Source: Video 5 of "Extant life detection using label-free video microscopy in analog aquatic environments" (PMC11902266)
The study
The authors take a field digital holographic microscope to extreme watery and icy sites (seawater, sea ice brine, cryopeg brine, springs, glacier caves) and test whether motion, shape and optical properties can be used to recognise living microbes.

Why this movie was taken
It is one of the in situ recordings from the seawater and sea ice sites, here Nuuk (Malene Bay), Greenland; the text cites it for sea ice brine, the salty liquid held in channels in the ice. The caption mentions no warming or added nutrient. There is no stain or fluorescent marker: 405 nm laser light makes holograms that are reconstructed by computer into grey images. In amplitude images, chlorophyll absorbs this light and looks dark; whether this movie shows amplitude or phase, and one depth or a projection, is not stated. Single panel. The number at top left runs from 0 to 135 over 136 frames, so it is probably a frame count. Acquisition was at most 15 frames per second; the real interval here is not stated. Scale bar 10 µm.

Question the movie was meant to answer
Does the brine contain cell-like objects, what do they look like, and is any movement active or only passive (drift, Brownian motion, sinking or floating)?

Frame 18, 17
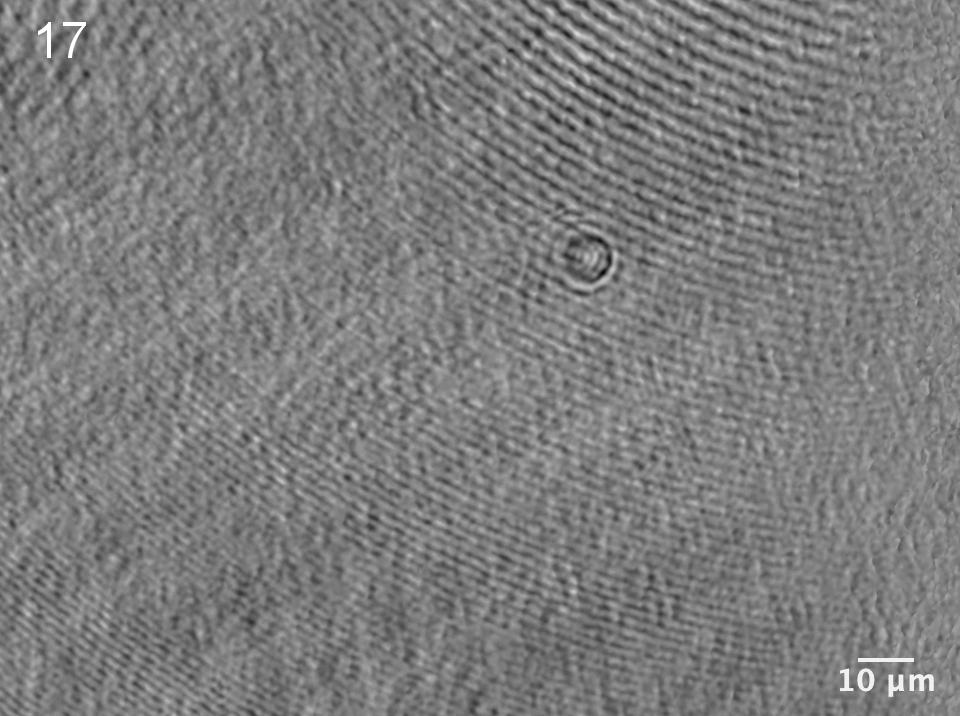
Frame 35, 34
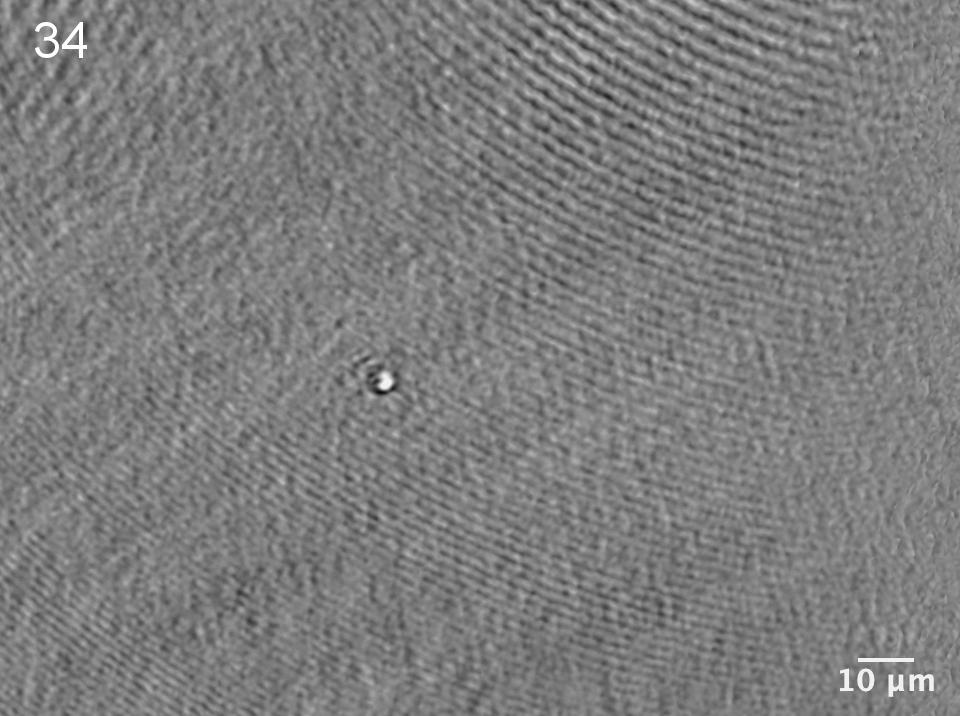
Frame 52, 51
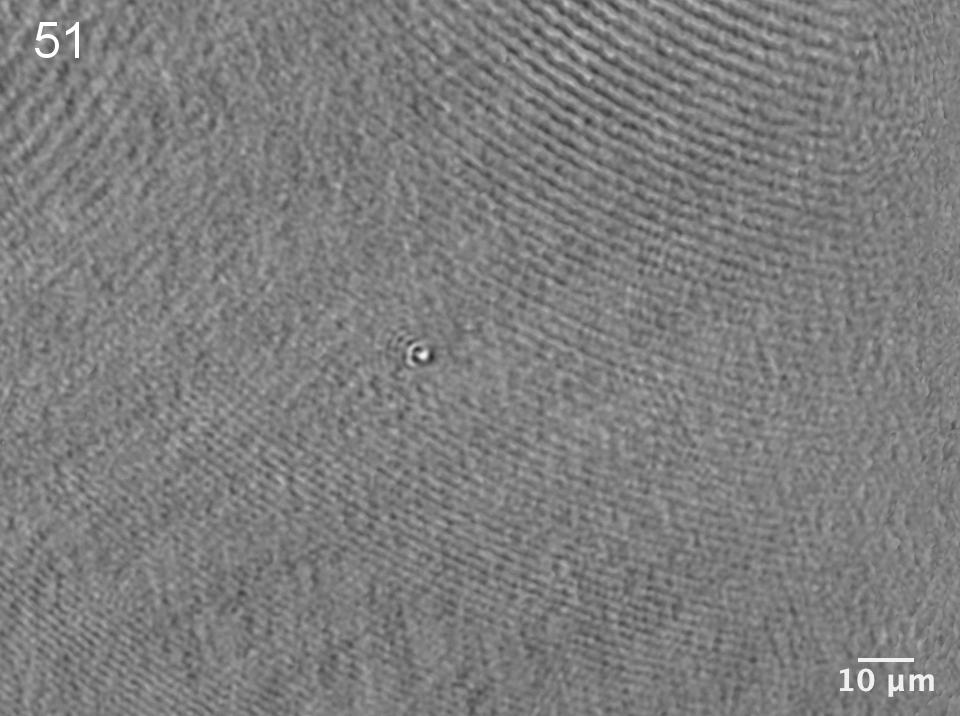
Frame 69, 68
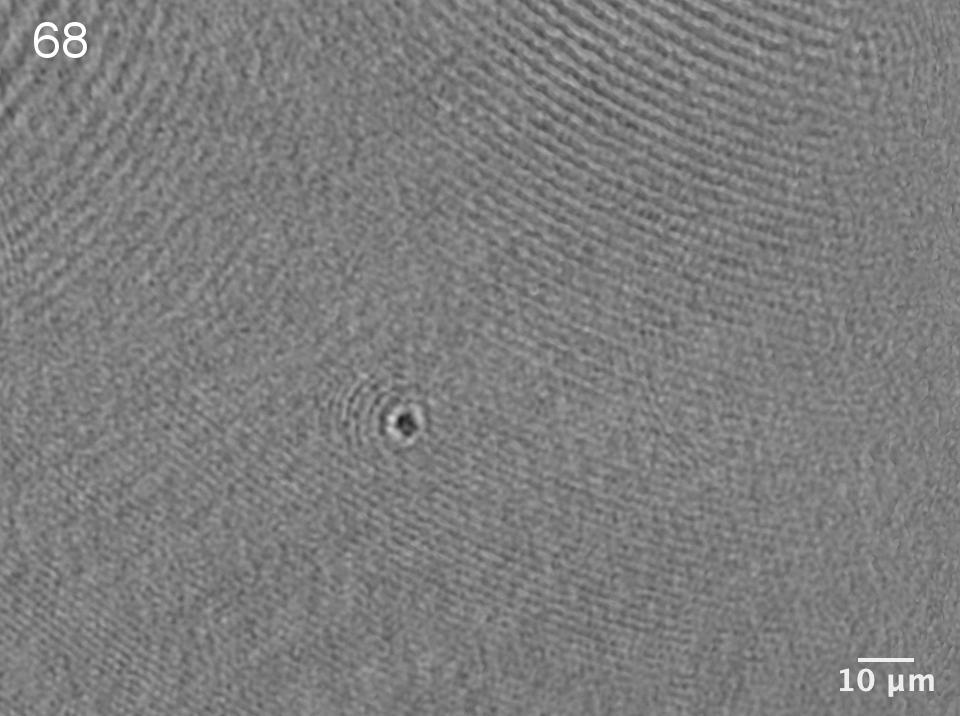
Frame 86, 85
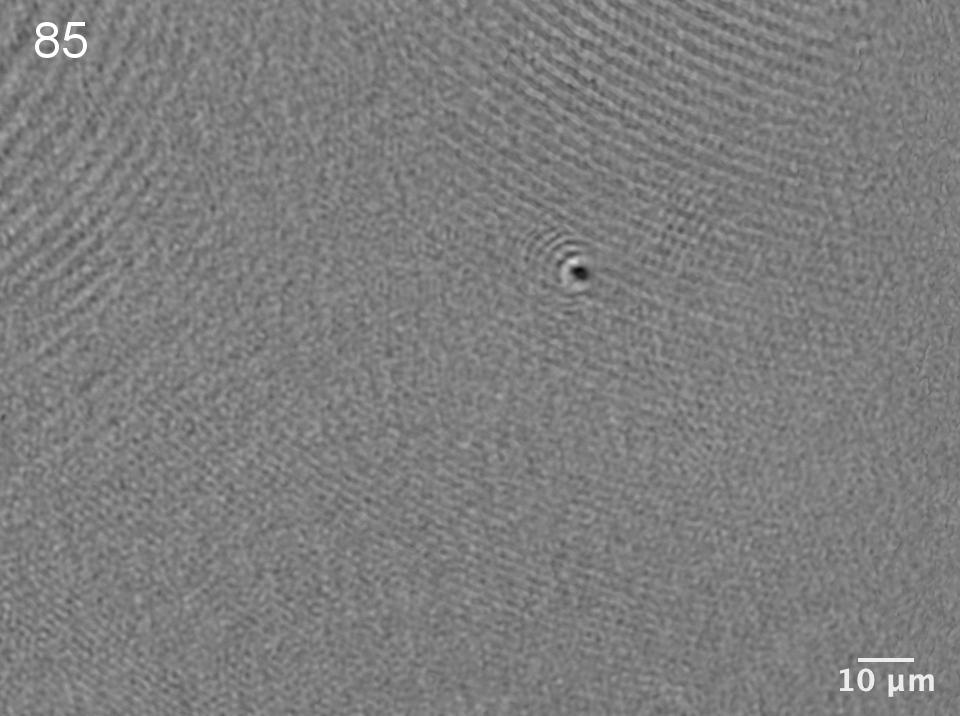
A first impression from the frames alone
Run lengths alternate between long and short, as if the cell has a long 'forward' and a short 'backing-up' mode. Seen (rough positions from the contact sheets plus the turn times in the notes): straight-line run lengths between reversals are about 55 µm (clock 14-40), 19 (40-48), 16 (48-66), 65 (66-96), 14 (96-102), 35 (102-115), 10 (115-122) and at least 50 (122-135, cut by the field edge). From clock 66 they go strictly long, short, long, short, long. The notes count reversals but do not see this order. Known: in many singly flagellated bacteria and some flagellates, forward and reverse swimming can differ in duration. Inference: short backing runs may only re-aim the cell, giving net migration instead of local shuttling. Caveats: few runs, lost and repeated frames, and hidden depth motion.

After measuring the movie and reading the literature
Ice-brine cell: long runs, short runs, hidden depth
One cell in Greenland sea ice brine swims in straight runs that, once its movement in depth is estimated and one missed bend is counted as a turn, go long-short-long-short through 9 of 9 runs; this rests on a turn chosen afterwards, on one cell, and was not seen in three cells from other movies.

The evidence against comes first. In the flat image this cell's runs do not strictly alternate. The reader's lengths are right, 58.6, 21.5, 17.7, 62.0, 14.1, 34.0, 14.6 and at least 49.8 µm, but two short runs follow each other and the order is not significant (p = 0.087 for lengths, 0.35 for durations). None of three turning cells tracked in other movies shows the pattern.

Depth changes the picture. The cell is mostly out of focus, and its rings report how far; the method was tested on synthetic discs in the real background. Between clock 47 and 66 the rings shrink, the centre flips from bright to dark, and the rings grow again. The cell was diving: this 'short' run is about 52 µm long in 3D. Its unusual slowness also disappears. So one of four short runs was a projection effect, as the reader feared; the other three remain short.

With the eight obvious turns, alternation still fails in 3D, because 52 µm is followed by 62 µm. But that 62 µm run is not straight. It holds by far the largest kink of the long runs, at clock 80. If this is a turn, the 3D lengths are 67, 24, 52, 39, 54, 15, 46, 17 and 51 µm: 9 of 9 alternate. This survives either depth estimate, a crossing of focus at 80, and 91% of jittered tracks. The nominal chance is 4.4%, but the turn was chosen after seeing the data, and counting two smaller bends breaks the order.

Turn angles hint at the same thing. The turns ending three short runs are oblique in 3D (98-127 degrees); five others are near-reversals (148-170). The split is fragile: it survives only 49% of jittered tracks, and one sign choice for depth near focus undoes it.

Asymmetric run-reverse-flick, with short backing runs and an oblique turn, is known in Vibrio cholerae. In S3, a small seawater cell turns by 97, 177, 105, 179 and 86 degrees, so oblique and full turns do alternate there, but its backing runs, labelled by angle, are not shorter.

Seen: the turns, the lengths and the dive. Inferred: forward and backward modes. Untested: flagellum, cause, benefit, identity. The paper reports only one swimming large microbe here and run-reverse in general; run order was not found. I give the two-mode reading about 35-40% for this one cell. Time-stamped raw holograms and more cells would decide.

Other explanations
1. Ordinary run-reverse with variable lengths, order by chance and post hoc segmentation: about 50%, the strongest rival. For: no significance with the eight obvious turns, 0 of 3 other cells alternate, smaller bends at 111 and 128 break the order. Against: the 80 kink is much the largest.

2. Short runs are all steep dives: true for 1 of 4 (47-66); not for 39-47, 97-102, 115-121, estimated depth change 6-11 µm. Depth is weak near focus for 115-121.

3. Kink at 80 is a depth-folding artefact: its depth part could be, since the cell is near focus there. The centre stays dark after 80 except for frame 80 itself, unlike the flip at 54, which argues against crossing. The flat-image bend of 53-54 degrees (26 over short windows) does not depend on depth; length order survives crossing.

4. Repeated or lost frames: cannot set lengths; may distort durations near 95-99.

5. Tracker error or drift: unlikely; one smooth path and continuous ring record.

6. A eukaryotic flagellate backing up rather than a bacterium: open. The authors call it a large microbe. The bright-dark flip means darkness here does not prove chlorophyll (inference from synthetic discs).

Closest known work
Nearest: PMC8478464 (Vibrio cholerae, passages read). Asymmetric run-reverse-flick, forward runs about 3.6 times longer than backward, flick near 90 degrees, more net spread. Same as the reader's idea including the benefit; differs in organism and in 23,062 3D tracks against one cell here; it found no correlation between the durations of consecutive forward and backward runs.
PMC4659942 (3D tracking, passages read): run-reverse-flick in Vibrio alginolyticus and Pseudoalteromonas haloplanktis; says projection distorts run lengths and turn angles, as found here.
PMC4640873 (V. alginolyticus, passages read): forward and backward intervals peak near 270 and 370 ms, so no long-forward bias; lag-1 correlations 0.04-0.11.
PMC4728210 (same group, Malene Bay brine, passages read): motile eukaryotes up to about 50 µm/s and one reversal; no run-order analysis in passages read.
PMC12173485 (passages read): model of run-reverse in flow.
Picoflagellate searches gave no matching paper.
Left as new: only a possible example in an unidentified cell in sea ice brine in situ.

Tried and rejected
Strict alternation in the flat image: fails, with or without the turn at 80. Strict alternation in 3D with eight turns: fails. Also splitting at 111 and 128: alternation fails. An extra split at 20 keeps alternation (first run 11 µm) but its fit gain is no clearer than other minor bends, so it is not used. Two classes of turn angle: fragile, 49-65% under jitter. Generalising to other cells: 0 of 3. Repeated frames as cause of the lengths: rejected. All short runs as dives: rejected for 3 of 4. Depth sign within 10 µm of focus and the flat depth at 109-117: unresolved. Real frame interval unknown; at the paper's stated 15 fps, 3-4 µm per frame would be 45-60 µm/s (inference).

